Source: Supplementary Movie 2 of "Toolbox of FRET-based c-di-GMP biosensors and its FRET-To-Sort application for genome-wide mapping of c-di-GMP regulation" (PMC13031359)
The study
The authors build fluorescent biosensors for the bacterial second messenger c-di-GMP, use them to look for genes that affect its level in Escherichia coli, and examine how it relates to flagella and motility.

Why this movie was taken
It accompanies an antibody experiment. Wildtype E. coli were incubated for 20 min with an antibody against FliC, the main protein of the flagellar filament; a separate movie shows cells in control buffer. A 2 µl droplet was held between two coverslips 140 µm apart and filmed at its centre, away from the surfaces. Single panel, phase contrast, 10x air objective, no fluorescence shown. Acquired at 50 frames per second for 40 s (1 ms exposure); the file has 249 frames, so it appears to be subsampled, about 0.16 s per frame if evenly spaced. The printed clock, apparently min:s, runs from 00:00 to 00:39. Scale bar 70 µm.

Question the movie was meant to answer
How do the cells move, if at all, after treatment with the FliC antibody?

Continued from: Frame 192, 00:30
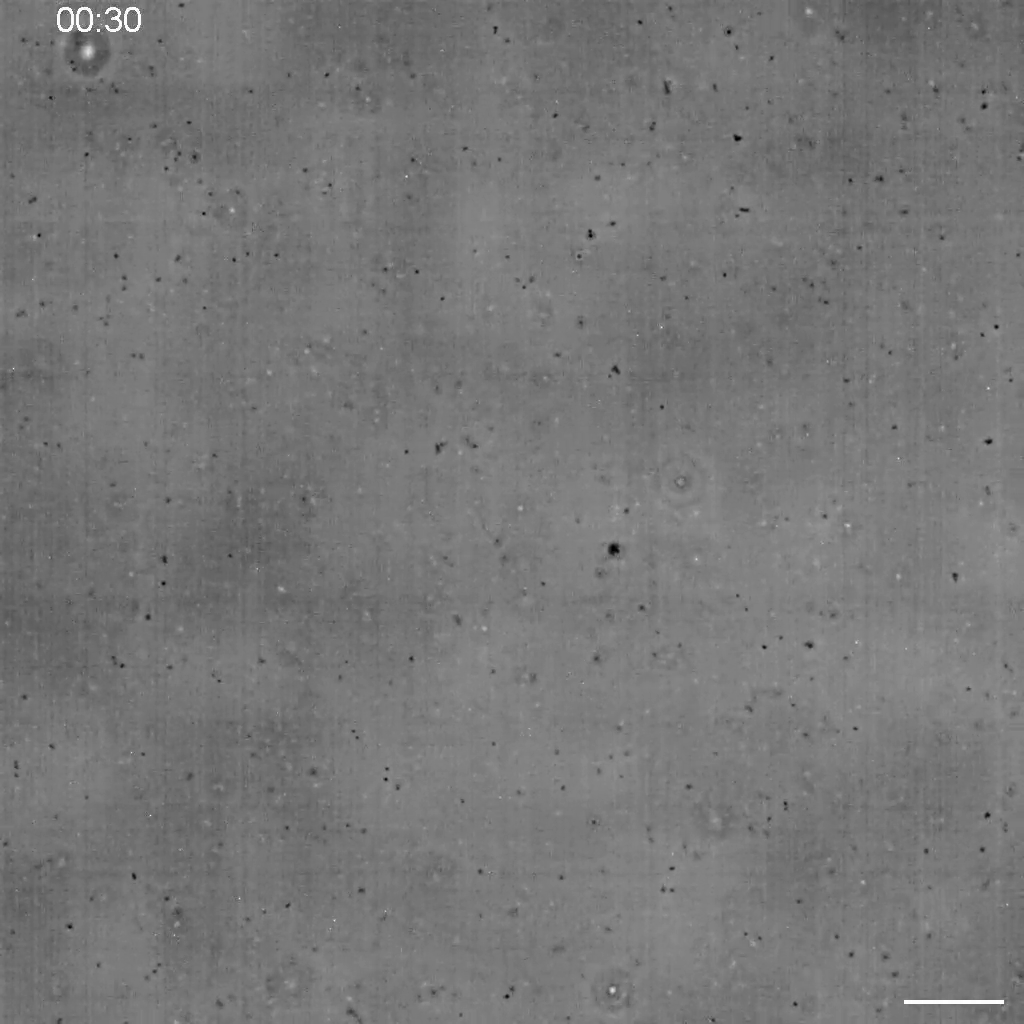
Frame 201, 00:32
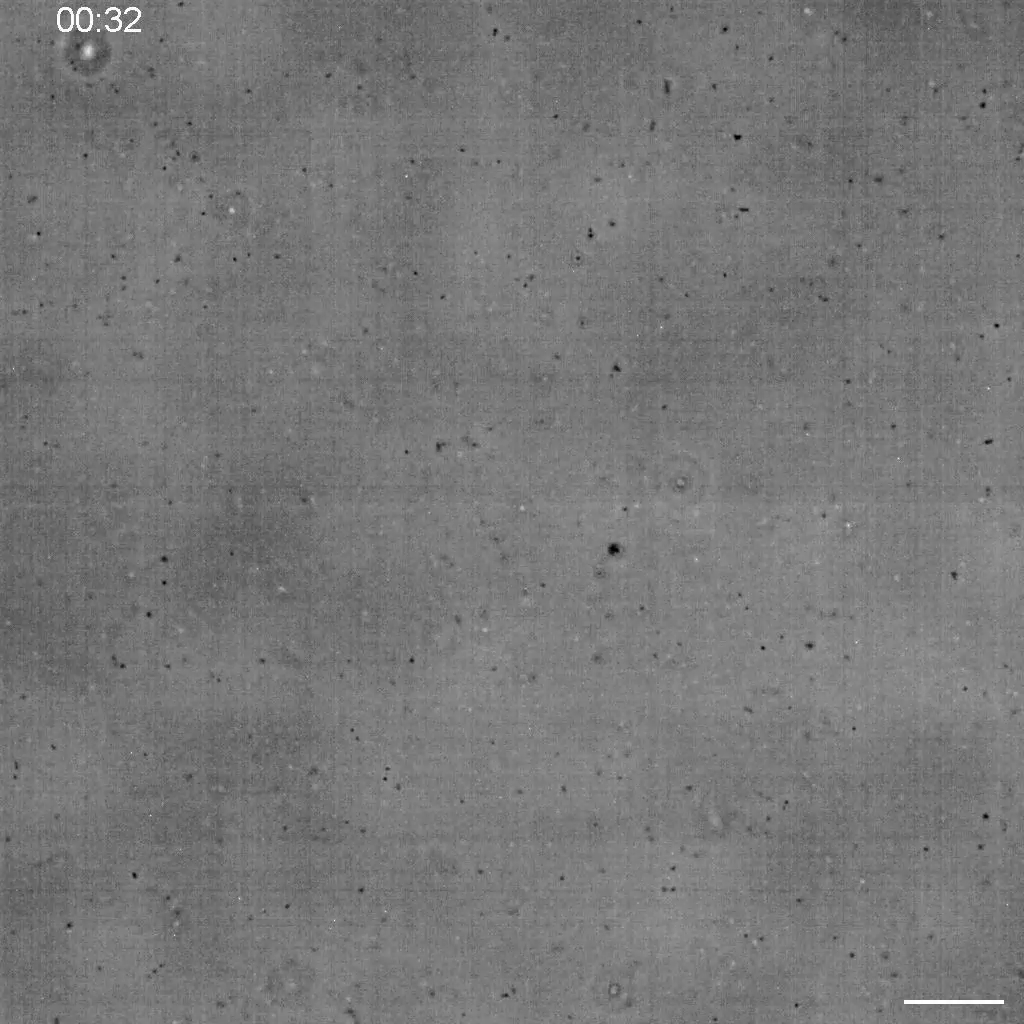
The cells still generate no useful thrust. Over roughly 1.5 s swimmers in the buffer control move about 6-26 µm, but the sharply focused cells end about 1 µm from their starting points, and nearly all within about 2 µm, in unrelated directions and with no run on the way. Diffusion predicts 1-1.5 µm, so the filaments still show no sign of working again.

The jointed pair shortens to a compact dark spot early in the interval and then stays compact, while its centre and the cell just beside it barely move. Attached cells tilting toward end-on would look like this. A turn that stops gives no support for steady motor-driven tumbling end over end, although spin about the long axis would be invisible.

The compact several-lobed bodies gain no clear members.

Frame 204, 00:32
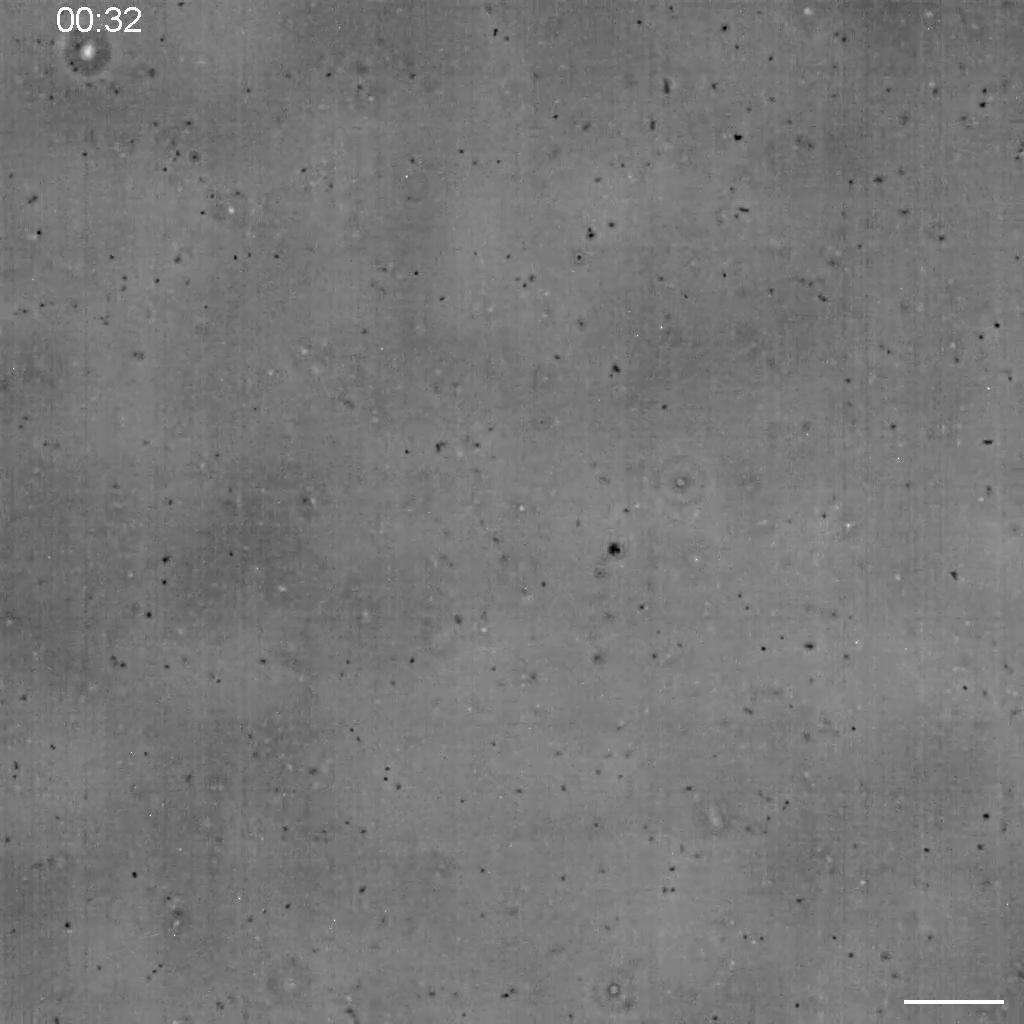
The cells still generate no useful thrust. Over about 0.5 s swimmers in the buffer control move roughly 2-9 µm, but the sharply focused cells end about 0.6 µm from their starting points, and nearly all within 1.3 µm, without an excursion and return in between. Diffusion predicts just under 1 µm, so the antibody-treated filaments show no sign of working again.

Close neighbours keep their spacing, and the compact several-lobed bodies gain no members. The jointed pair, compact until now, looks slightly elongated at the end, with a faint extension on one side. It may be starting to tilt out of the end-on position, but so small a change is not evidence of motor torque.

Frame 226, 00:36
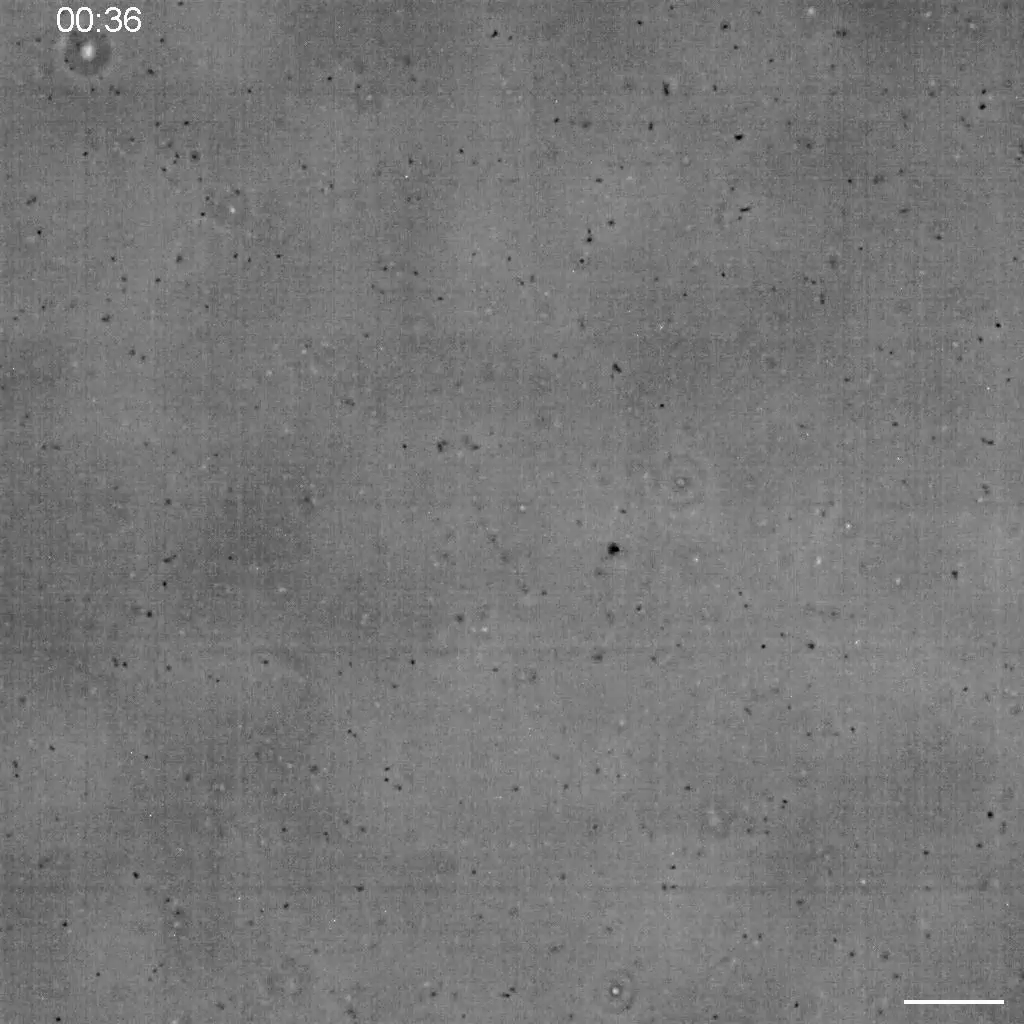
The cells still generate no useful thrust. Over about 3.5 s swimmers in the buffer control move roughly 12-58 µm, but the sharply focused cells end about 1.5 µm from their starting points, and nearly all within 3.5 µm, in unrelated directions and with no run on the way. Diffusion predicts about 2 µm or slightly less, so the filaments show no recovery this late in the movie.

The jointed pair that had just begun to look elongated does lengthen: over the first 1.5-2 s it opens into a narrow body about 10 µm long, then stays extended with its angle shifting by a few tens of degrees and its parts 5-6 µm apart. This supports the last note's suggestion of a tilt toward side-on. Its neighbour barely moves, so local flow is unlikely, and a turn that then settles does not look like steady motor torque. Growth is far too slow to explain it.

The compact several-lobed bodies gain no clear members.

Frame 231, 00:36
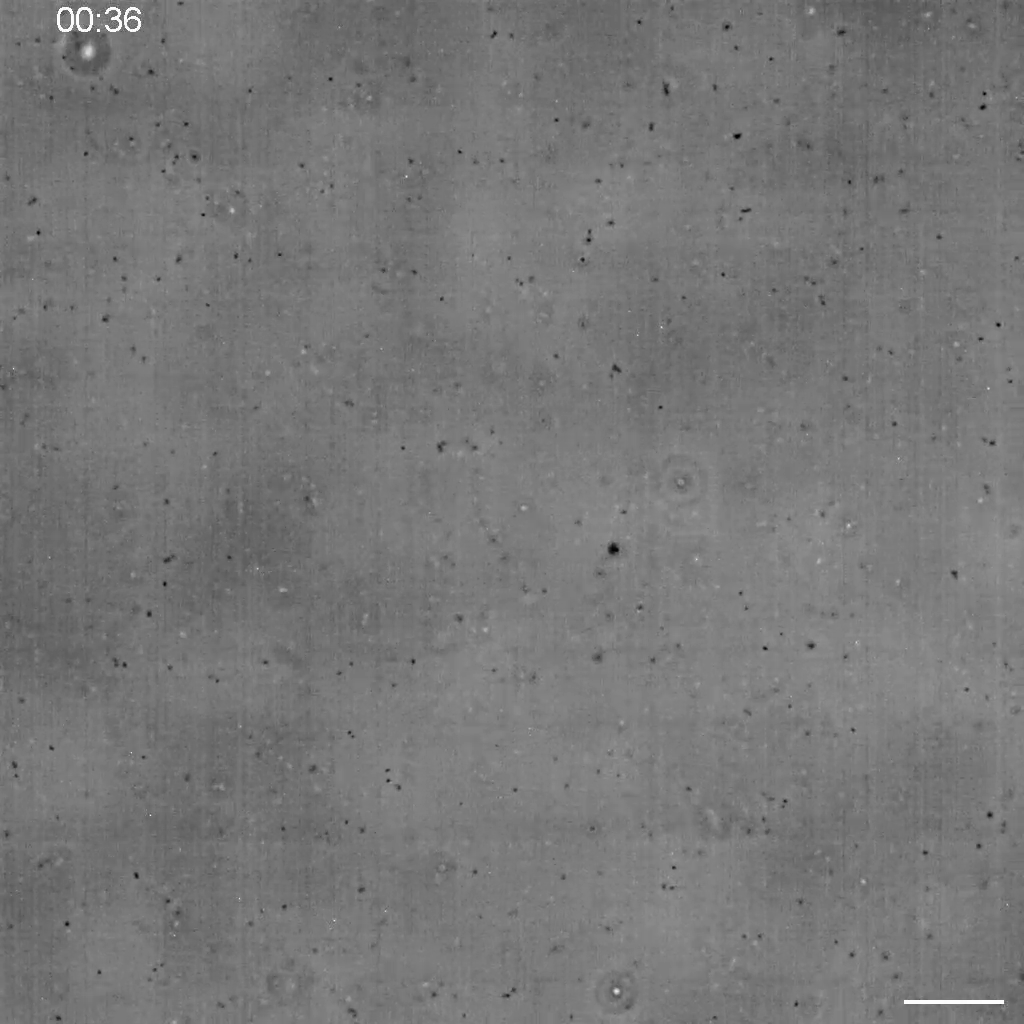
The cells still generate no useful thrust. Over about 0.8 s swimmers in the buffer control move roughly 3-15 µm, but the sharply focused cells end about 0.7 µm from their starting points, and nearly all within 1.6 µm, with no excursion and return in between. Diffusion predicts about 1 µm or slightly less, so the filaments remain without a detectable propulsive effect near the end of the movie.

Close neighbours shift by only about a micrometre and keep their arrangement. The jointed pair stays extended in place, its angle rocking by about ten degrees and coming back. That gives no sign of end-over-end driving, though spin about its long axis would be invisible, so motor activity stays unresolved.

The compact several-lobed bodies gain no clear members.

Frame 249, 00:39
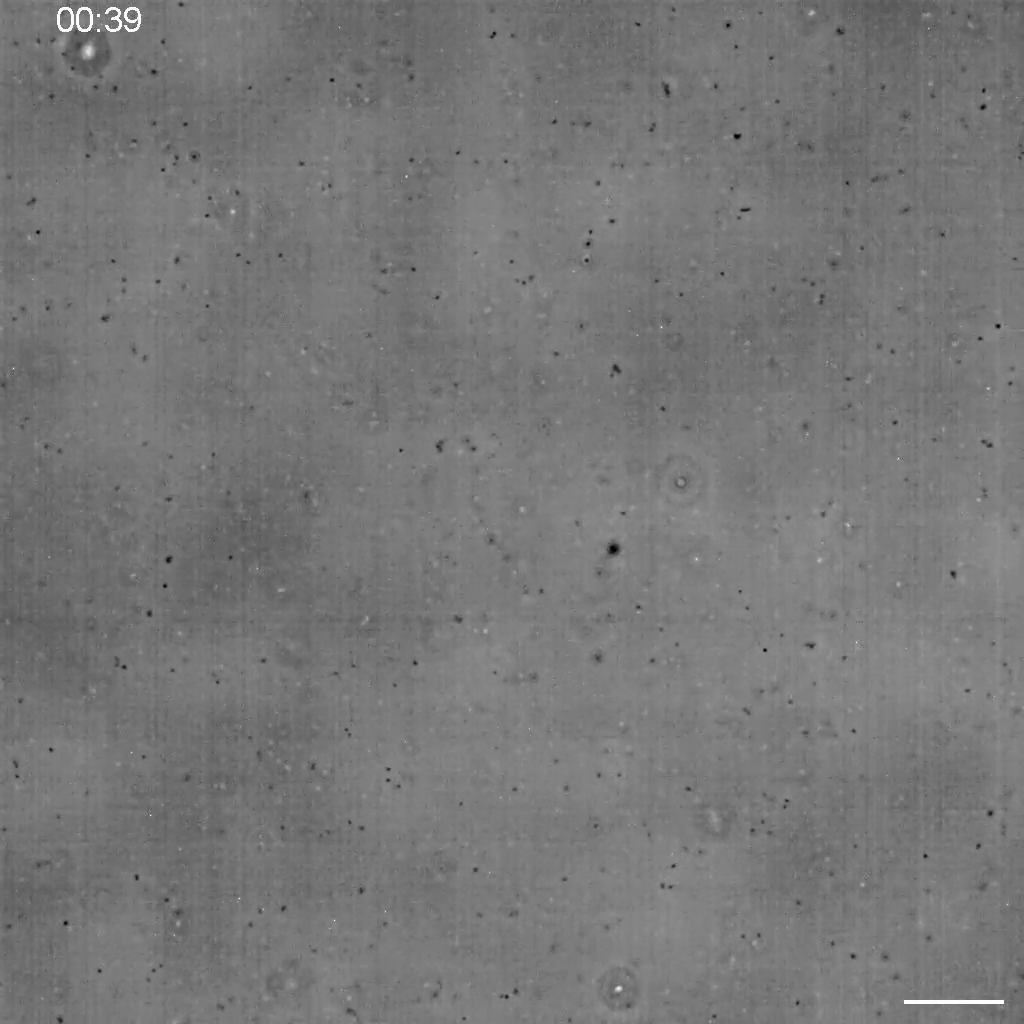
The cells end the movie without recovering useful thrust. Over about 3 s swimmers in the buffer control move roughly 11-48 µm, but the sharply focused cells end about 1.3 µm from their starting points, and nearly all within 3 µm, in unrelated directions and with no run on the way. Diffusion predicts 1.5-2 µm.

The jointed pair first swings by about 30° to a steeper angle within about a second, then shortens over the rest of the interval from about 10 to 6 µm into a compact dark spot, while its centre and a neighbouring cell barely move. Attached cells turning toward end-on would do this; weak motor torque is possible but not needed.

Across some 39 s, no cell swims, while about two-thirds of the cell tracks in control buffer do, so the antibody treatment and not the preparation is the likely cause. Most immobile cells are single, which fits antibody jamming the filaments of individual cells. Motor rotation and c-di-GMP remain unseen here.

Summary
*E. coli* swims by rotating flagellar motors that turn helical FliC filaments, which bundle behind the body to give thrust. A bivalent antibody against FliC can link filaments to each other, or subunits along one, so the bundle probably jams or loses its working shape. Neither filaments nor motors are resolved here.

Immobilisation was already complete at 00:00, after the 20 min incubation, so its onset was not filmed. Cells moved about 0.4 µm in a third of a second, 1 µm in 1.8 s and 1.6 µm in 5 s, the same at 00:04-00:09 as at 00:22-00:27. Their mean squared displacement grew roughly in proportion to time, as diffusion requires, with a coefficient near 0.2 µm²/s. Over the whole movie they ended a median of 4 µm from where they started, and 95% within 11 µm, including a slow common drift of about 1.5 µm. A minority of bodies are small groups of cells; they did not clearly grow in number, and no motility returned. The single largest dark spot is a fixed speck, present in the control movie too.

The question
The cells do not swim. None of about 700 tracked bodies moved faster than 4 µm/s when averaged over a second, and a search of fainter, out-of-focus bodies found no convincing swimmer. The same measurements on the buffer-control movie find about two-thirds of tracked time spent swimming, at a median of 11 µm/s (mostly 6-19), with some swimmers among the faint bodies too. The intervals 00:04-00:09, 00:09-00:14, 00:17-00:22 and 00:22-00:27 are most telling: control swimmers move about 15-76 µm in 5 s. Because control cells swim, the loss follows antibody treatment. The movie cannot show how: filament state, motor rotation and c-di-GMP are not visible. In *Vibrio cholerae*, whole antibodies against the sugar coat of the sheathed flagellum stop motility and Fab fragments do not [PMC7683404], which makes crosslinking a plausible mechanism here.

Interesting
First, large, often several-lobed bodies number about 15 in each frame of roughly 150 sharp bodies, against one or two among about 120 in the control. Antibody probably links some cells through their filaments during the incubation. Confidence is moderate, since this is one field of each. Most immobile cells are still single, so agglutination is not needed for the arrest. Monovalent Fab fragments and labelled filaments would test both points.

Second, one body with two parts about 6 µm apart bends at its junction and repeatedly opens and folds, for example at 00:04-00:09, 00:13-00:16 and 00:32-00:39. It is more likely attached cells than a dividing one. It turns by about 17° in 0.8 s, some three times more than other bodies of similar length, but its swings reverse and level off. A loose joint is the simplest reason; residual motor torque is possible. Confidence is low to moderate. High-magnification imaging with and without a motor-stopping uncoupler, or in motor-paralysed cells, would separate them.

Third, cells 6 µm or more apart separate about as fast as independent cells should, while the few closer pairs tend to move together. One trio loosened by 00:09, when a fourth cell closed on one of its members and later merged with it in projection. So most neighbours are not tethered, and links seem limited to cells almost in contact. Confidence is moderate; three-dimensional tracking would test it.

